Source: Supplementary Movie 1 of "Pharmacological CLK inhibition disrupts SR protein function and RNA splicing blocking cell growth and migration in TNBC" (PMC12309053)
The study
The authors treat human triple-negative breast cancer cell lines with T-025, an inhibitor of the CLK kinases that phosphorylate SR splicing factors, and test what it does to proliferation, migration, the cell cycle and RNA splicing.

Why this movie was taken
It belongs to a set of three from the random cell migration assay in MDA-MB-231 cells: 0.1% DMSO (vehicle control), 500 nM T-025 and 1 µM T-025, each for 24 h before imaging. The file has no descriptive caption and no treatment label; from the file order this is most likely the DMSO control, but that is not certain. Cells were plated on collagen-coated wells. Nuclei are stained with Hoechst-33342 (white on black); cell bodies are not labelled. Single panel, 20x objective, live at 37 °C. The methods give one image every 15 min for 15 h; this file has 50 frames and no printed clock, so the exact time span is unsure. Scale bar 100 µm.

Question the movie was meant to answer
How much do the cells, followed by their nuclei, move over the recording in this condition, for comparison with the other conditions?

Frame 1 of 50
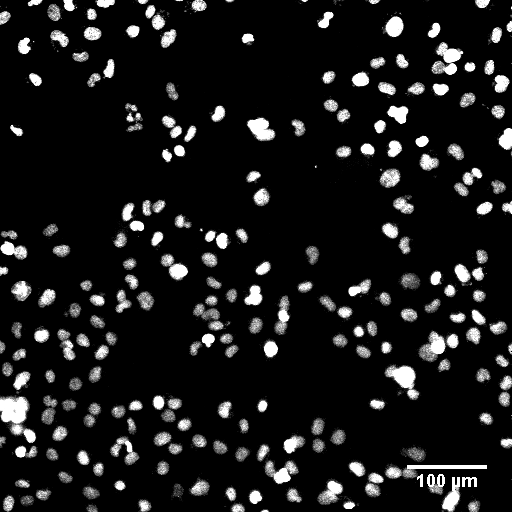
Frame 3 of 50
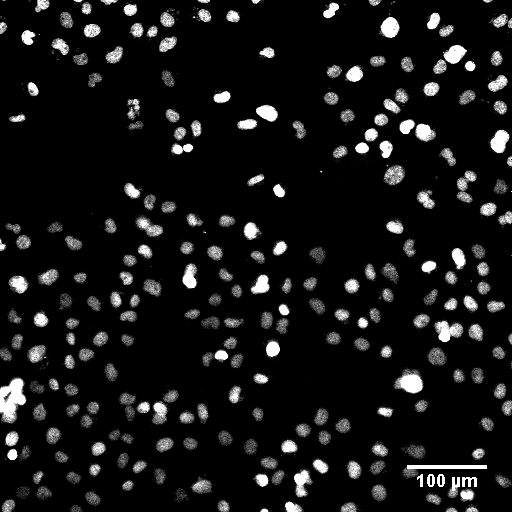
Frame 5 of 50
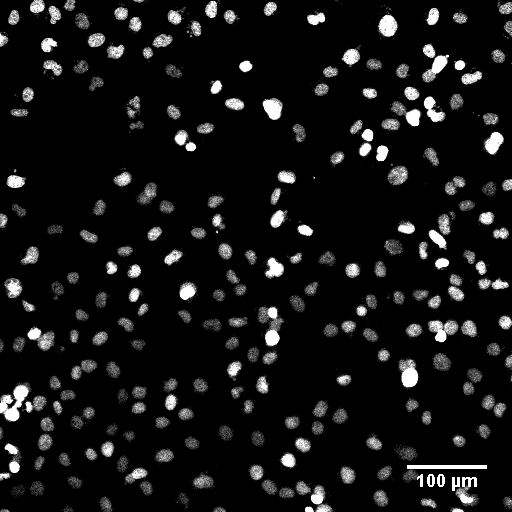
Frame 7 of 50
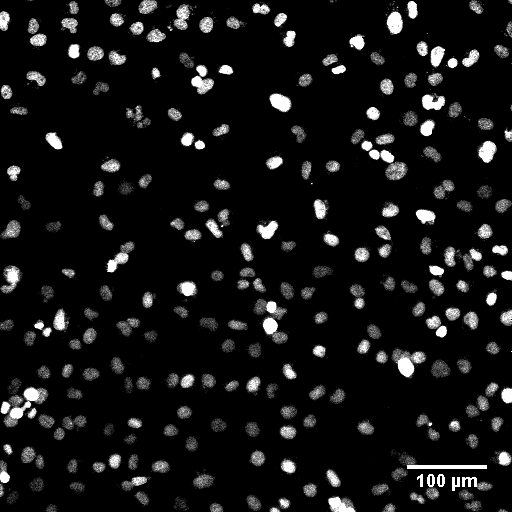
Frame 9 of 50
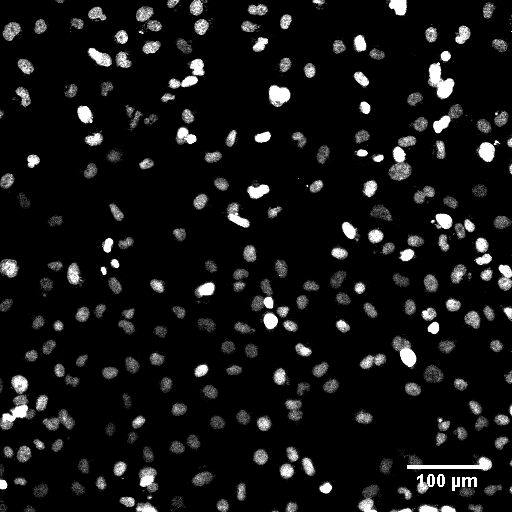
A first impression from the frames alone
A free DNA-positive particle seems to be picked up by a passing cell and kept for hours. In frames 1–8 one small bright speck lies in the gap on no nucleus and drifts slowly, by roughly 20 µm. A nucleus reaches it around frames 9–10. From then to about frame 25 a speck of similar size stays on one slow, dim nucleus, and its path is continuous with the free speck. Capture, unlike mere joint movement, is rarely readable from nuclei alone. Inference: the cell swallowed the particle or holds it on its surface. The drift before contact could be transport on an unseen lamella or medium flow. Dead-cell uptake by cancer cells is known, but I do not know of a single traced particle in this assay. An internal micronucleus or chromatin spot that happened to appear as the speck was lost is the main alternative.

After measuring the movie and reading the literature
DNA-stained speck ends up riding a nucleus
In one clear case, a tiny DNA-stained speck seen away from any nucleus ends up on one cancer cell's nucleus and travels with it for at least 17 frames, but whether the cell picked it up then or was already carrying it is not settled.

Capture cannot be shown here. Only nuclei are stained, so a speck in a dark gap may already lie on or inside an unlabelled cell; Fig. 2E shows bodies of this cell line reaching tens of micrometres from the nucleus. No depth or membrane data exist.

What is seen is firm for one event. A compact DNA-stained speck moves about 23 µm over frames 1-8. In frame 9 it lies at the edge of an arriving nucleus, and in frame 10 on its rim, both having moved together. Through frame 25 they share about 117 µm of travel, step correlation 0.96, residual 2 px; the best of 30 other nuclei reached 0.58. This nucleus carried no comparable spot before, so a coincidental micronucleus is unlikely, though 3% of sampled nuclei have a similar spot. This satisfies the first reader's own tests for continuity.

It is rare: 1 of 3 free specks in this movie, and 0 of 30 in the other two with clear joint travel. Three of those 30 later overlap a nucleus, with correlations of only 0.44-0.63 over short paths; nuclei there hardly moved, so absence is weak evidence. In Material 9 one speck crosses a slow nucleus in projection, which I no longer count as a repeat.

Two results went against the capture reading. First, the speck shifts from one side of the nucleus to the other, which I had taken as a sign that it lies outside the nucleoplasm. In a control, 6 of 17 other long-lived spots shifted as much; as their own location is unknown, this neither supports nor refutes it. Second, in frames 3-7, before contact, speck and nucleus already moved in parallel about 35 µm apart; no other of 103 nuclei matched as closely by residual. Then the nucleus advanced to the speck. The cell may therefore have carried it on a protrusion. That window was picked afterwards, and longer windows are unremarkable. Earlier carriage and fresh pick-up remain about equally likely; swallowing versus sticking is untested.

I found no report or plot of this in the source paper's passages, Fig. 2 or Supplementary Figs 1 and 2. The nearest opened work shows migrating MDA-MB-231 cells clearing beads from their path, and uptake of DNA-bearing debris by non-professional phagocytes is established. What is left is one well-traced speck, an illustration of known behaviour. A membrane label with confocal stacks would decide when and whether it was internalised.

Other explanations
1) Already in or on this cell before nuclear contact (cytoplasmic body, extruded micronucleus, or particle on a lamella), so no capture was filmed; about 45%. For: parallel movement in frames 2-7; Fig. 2E shows bodies of this line reaching tens of µm from the nucleus. Against: frame 1-2 steps disagree, and full frames 1-8 are unremarkable.
2) Fresh pick-up around frames 8-10; about 40%. For: speck steps change from mostly 2-6 px to 10-13 px as the nucleus arrives. Against: it was moving before, and contact with a nucleus is not contact with a cell.
3) Separate internal chromatin spot or micronucleus appearing as the speck vanished; about 5%. For: 71 of 2,396 sampled unsaturated nuclei (3%) carry so strong a spot. Against: frame 9-10 continuity and no earlier spot.
4) Particle carried or pushed by an unseen neighbour before frame 9; about 8%. Not testable.
5) Chance overlap, fixed debris or camera/display artefact; under 2%. Against: about 117 µm of shared travel with 2 px residual.

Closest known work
NEAREST, PMC2195451 (opened): phagokinetic tracks; migrating cells, including MDA-MB-231, clear substrate-bound beads. Same: same line removes particles as it migrates. Differs: 340 nm beads, population tracks. Left as new: only that one DNA-stained speck is traced to one nucleus and along with it.
PMC3344932 (opened): fibroblasts engulf apoptotic DNA-bearing cancer cell bodies, which lie towards the nucleus; confocal proof. Differs: recipient, no migration track.
PMC5447133 (opened): labelled chromatin from dying cells inside NIH3T3 cells and nuclei at 6 h. Differs: fixed cells, no single track.
PMC8325834 (opened): leukocyte engulfment by normal and tumour lines; states that cannibal cells take up dead cells and amorphous material. Differs: whole cells.
PMC9632905 (opened in part): engulfment by senescent tumour cells. Differs: whole-cell prey after chemotherapy.
Not opened, abstracts only: PMC2360754, uptake of apoptotic bodies with DNA transfer; PMC2518865, viral particles transported along cell protrusions.

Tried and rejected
Stage drift: too small. Earlier nuclear spot: none. Chance joint movement: rejected against 30 nuclei. Sliding across the nucleus as proof of an extranuclear particle: withdrawn, 6 of 17 control spots shift as much. Material 9 as a clear repeat: withdrawn, correlation 0.28 for the whole approach and crossing and 0.44 on the nucleus. The looser search in a check (3, 11 and 6 tracks) mixed arrivals with departures and clustered debris; replaced by a check. First tracker failed at frame 20; its 0.47 correlation and 13 px residual came from that jump and were replaced in a check. Brightness conservation: unusable, clipped black level and saturation. Following beyond frame 26 failed. Main track at frames 30-42 could not be re-followed.

